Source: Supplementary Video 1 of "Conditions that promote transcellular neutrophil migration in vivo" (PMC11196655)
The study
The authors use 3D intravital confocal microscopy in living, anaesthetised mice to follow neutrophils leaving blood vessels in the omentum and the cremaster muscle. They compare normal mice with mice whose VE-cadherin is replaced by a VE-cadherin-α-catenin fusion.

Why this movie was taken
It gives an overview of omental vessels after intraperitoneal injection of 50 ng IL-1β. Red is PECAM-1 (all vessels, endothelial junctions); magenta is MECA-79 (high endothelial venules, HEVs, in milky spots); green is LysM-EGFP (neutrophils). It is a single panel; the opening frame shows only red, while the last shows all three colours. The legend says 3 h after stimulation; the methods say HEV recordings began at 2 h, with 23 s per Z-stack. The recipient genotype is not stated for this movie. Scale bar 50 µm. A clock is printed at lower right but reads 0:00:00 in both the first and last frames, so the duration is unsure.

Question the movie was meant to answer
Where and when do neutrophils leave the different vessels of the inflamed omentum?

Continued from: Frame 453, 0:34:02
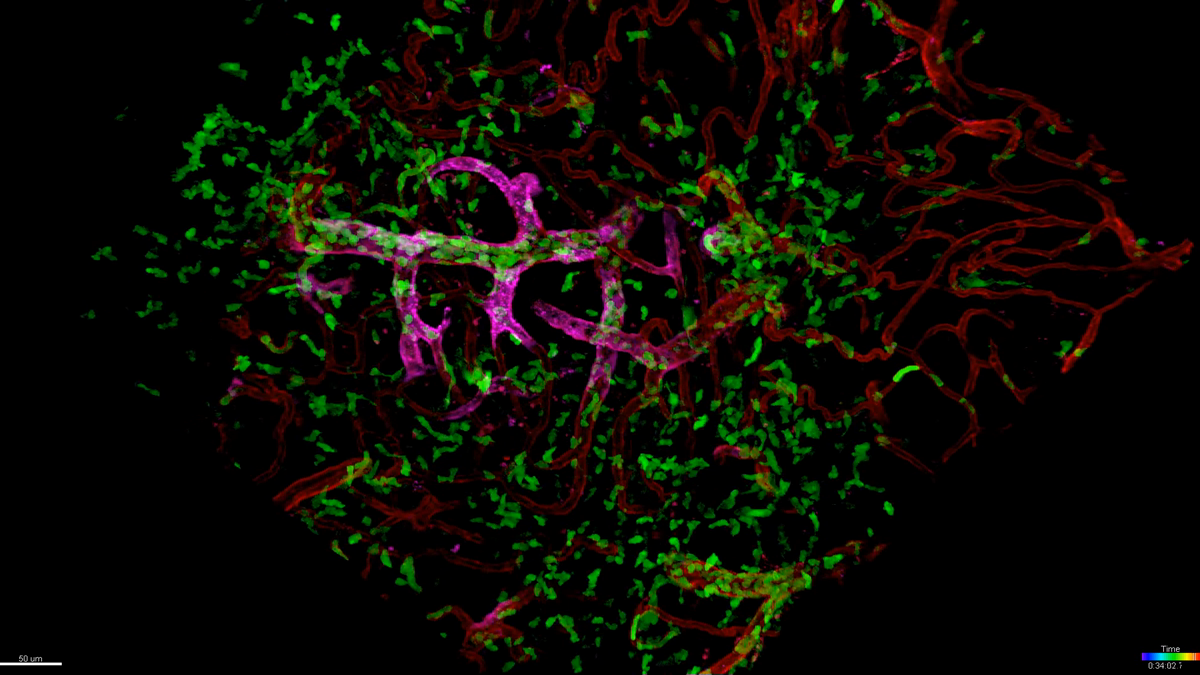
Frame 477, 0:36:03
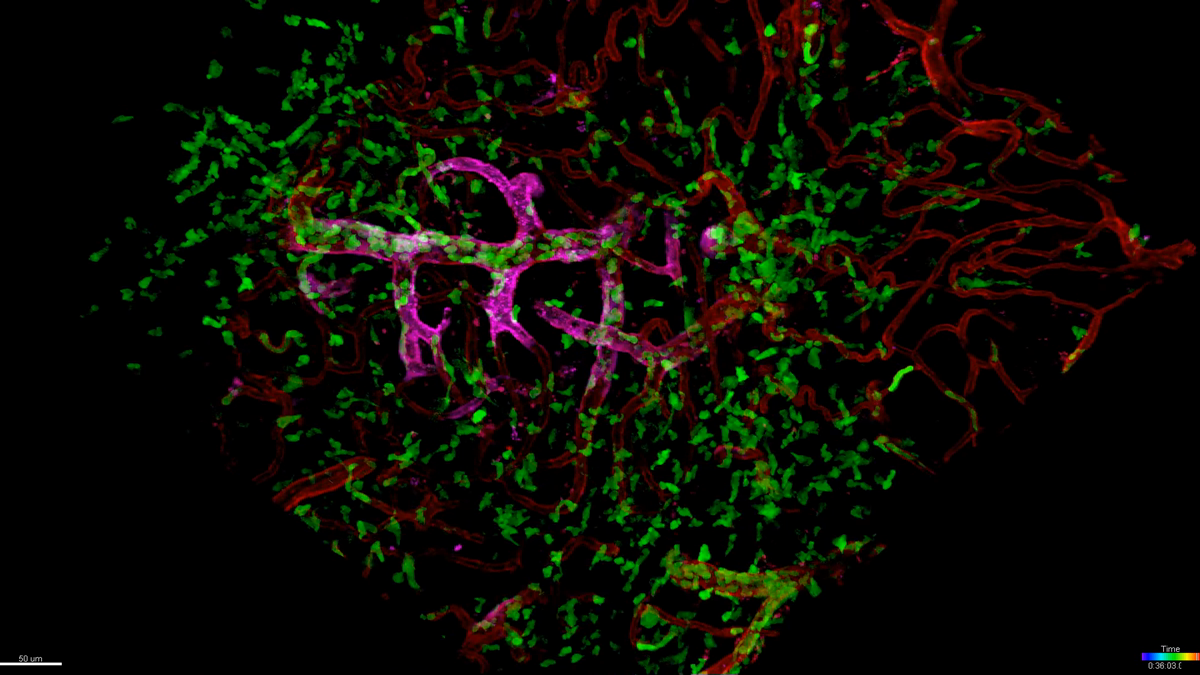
Neutrophils in the tissue between the HEV network and the ordinary venule have separated again. The row of touching cells is gone, and many broader, irregular cells are spread across the region, so the clumping was brief and not a growing swarm.

Neutrophils beyond the partly MECA-79-negative venule now fill more of the tissue toward the capillaries, while that venule and the short MECA-79-positive segment beside it hold fewer. This pairing fits local exit, although detachment into blood plus arrival through the tissue would look alike. The distant capillary field, nearly neutrophil-free earlier, has also gained cells, some in single file inside thin vessels and others beside them. In the HEV branch running down from the trunk, cells extend farther along the MECA-79-poor continuation, supporting luminal crawling.

The bright cell in the middle side branch's fork has left its place; a similar one lies about 20 µm nearer the trunk. The capillary rod has tilted and shifted slightly, so I overstated their firm arrest. The trunk stays occupied but shows more MECA-79-positive wall, the ordinary venule stays lined, and the fan outside the trunk's MECA-79-poor end has loosened into elongated cells. All this follows a hold lasting past 0:35:04, so no crossing is resolved.

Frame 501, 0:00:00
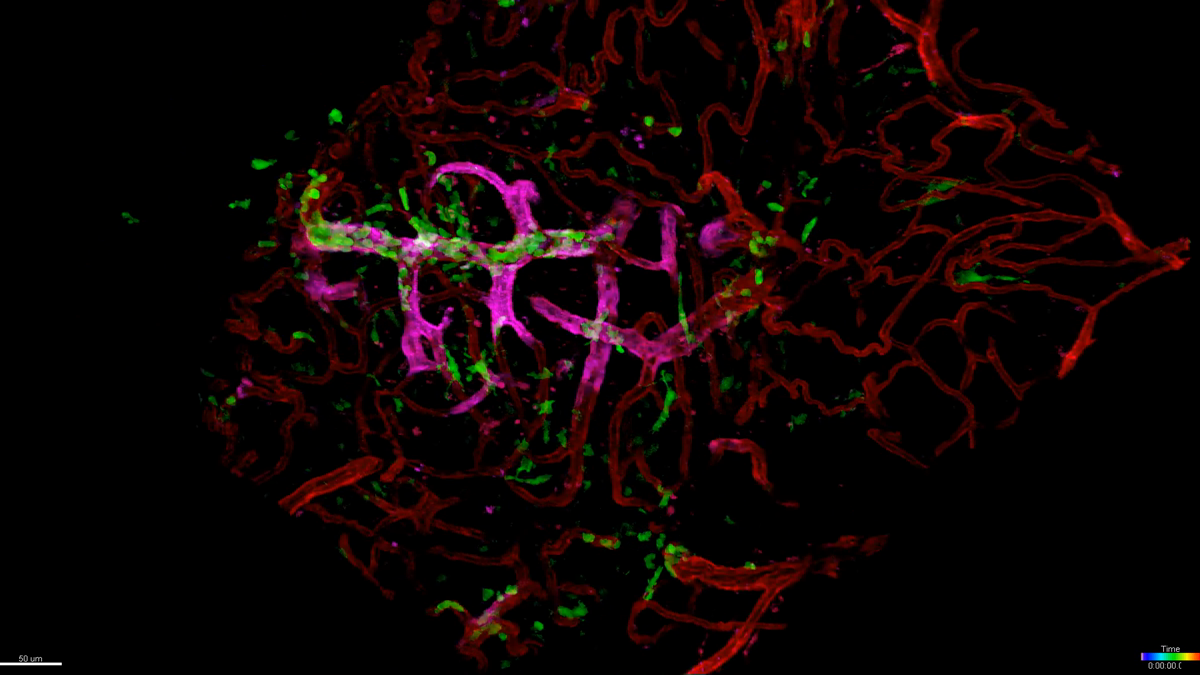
The neutrophils have not suddenly left the omentum: the movie has returned to its starting time after a held image, so this is a before-and-after comparison. At the start, neutrophils pack the HEV trunk and a small MECA-79-positive segment near the ordinary venule. That venule is nearly bare except at one end, and few lie in the tissue beyond the trunk. By about 37 minutes, they line the ordinary venule, occupy the partly MECA-79-negative venule and spread through most of the surrounding tissue. The trunk is still occupied but no fuller than at the start.

HEVs therefore load first, perhaps through L-selectin and nearby milky-spot chemokines, while ordinary venules capture cells later, probably as their own endothelium becomes activated. In the omentum inflamed with TNF, exit also begins at HEVs and needs MECA-79-reactive sugars, L- and E-selectin (PMC4785224). Both ordinary vessels are now less full than at their peak while the tissue is fullest, as expected if cells are leaving faster than they are replaced. The net gain in tissue supports sustained exit near both vessel types, although some cells could have migrated in from outside the field. The intact vascular layout fits exit without gross disruption, but the junctional or transcellular route remains unresolved.

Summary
IL-1β-activated venules capture neutrophils from blood; the cells adhere, crawl, probably cross the wall and migrate through tissue. At clock zero, shown again in the last frame, neutrophils already pack the MECA-79-positive HEV trunk, while the wide PECAM-1-positive, MECA-79-negative venule is nearly bare except at one end. By 0:07:00 more cells lie outside the trunk's MECA-79-poor end. The ordinary venule gains rounded neutrophils at 0:09:01, a denser, flatter lining by 0:11:34, and about 80% coverage by 0:22:01. Around 0:20–0:22 a collar outside the trunk's end opens into a fan, probably after exit. A second MECA-79-poor venule, beyond the HEV network, fills from about 0:20. By 0:24:01 the ordinary venule has its own collar, and by 0:27:32 files of cells point away from it. Tissue neutrophils keep increasing to about 0:37, while the trunk and both ordinary venules pass their peak load and the vascular layout stays intact. Capture, exit and dispersal therefore overlap, with HEVs ahead of ordinary venules.

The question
Largely answered for where and in what order, not for how. Neutrophils probably leave the HEV trunk, especially its MECA-79-poor end, throughout the recording; the clearest evidence is the growing outside population from 0:07:00 and the collar-to-fan sequence by 0:22:01. They probably leave the ordinary venule later: it loads at 0:09:01, tissue cells increase beside it from 0:14:41, and the collar and outward files appear at 0:24:01–0:27:32. The venule beyond the HEV network follows. The distant capillaries stay comparatively sparse but gain some cells at the end. The same order, HEVs first, is reported for the TNF-inflamed omentum (PMC4785224). Images are about two minutes apart, so no individual crossing is resolved, migration from neighbouring tissue could contribute, and recruitment began before recording. Exit onset at the HEV and the junctional or transcellular route are therefore not shown.

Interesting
The strongly MECA-79-positive arch is nearly free of neutrophils at first while the connected trunk is packed. Cells then cover about a third of it at 0:14:41 and 0:17:39, and it is nearly clear again at 0:36:03. HEV sugars are therefore present without lasting arrest; flow, chemokine or crawling from the trunk may decide. I am confident of the pattern, not the cause; measure flow and stain for E-selectin, ICAM-1 and CXCL1 in both segments.

The ordinary venule fills abruptly between 0:07:00 and 0:09:01, and the venule beyond the HEV network only after about 0:18. Their endothelium may activate later, or blood flow may have changed. The delay is clear, but in one field; test it with repeated movies, flow tracers and timed selectin or integrin blockade.

Neutrophils repeatedly trace a narrow loop at the arch's tip, seen from 0:02:02 to the end. It coincides with a PECAM-1-positive capillary already visible in the first frame, so they are probably squeezed inside it. The vessel is clear, but a projection cannot prove the lumen; image optical sections with a luminal dye and a basement-membrane label.

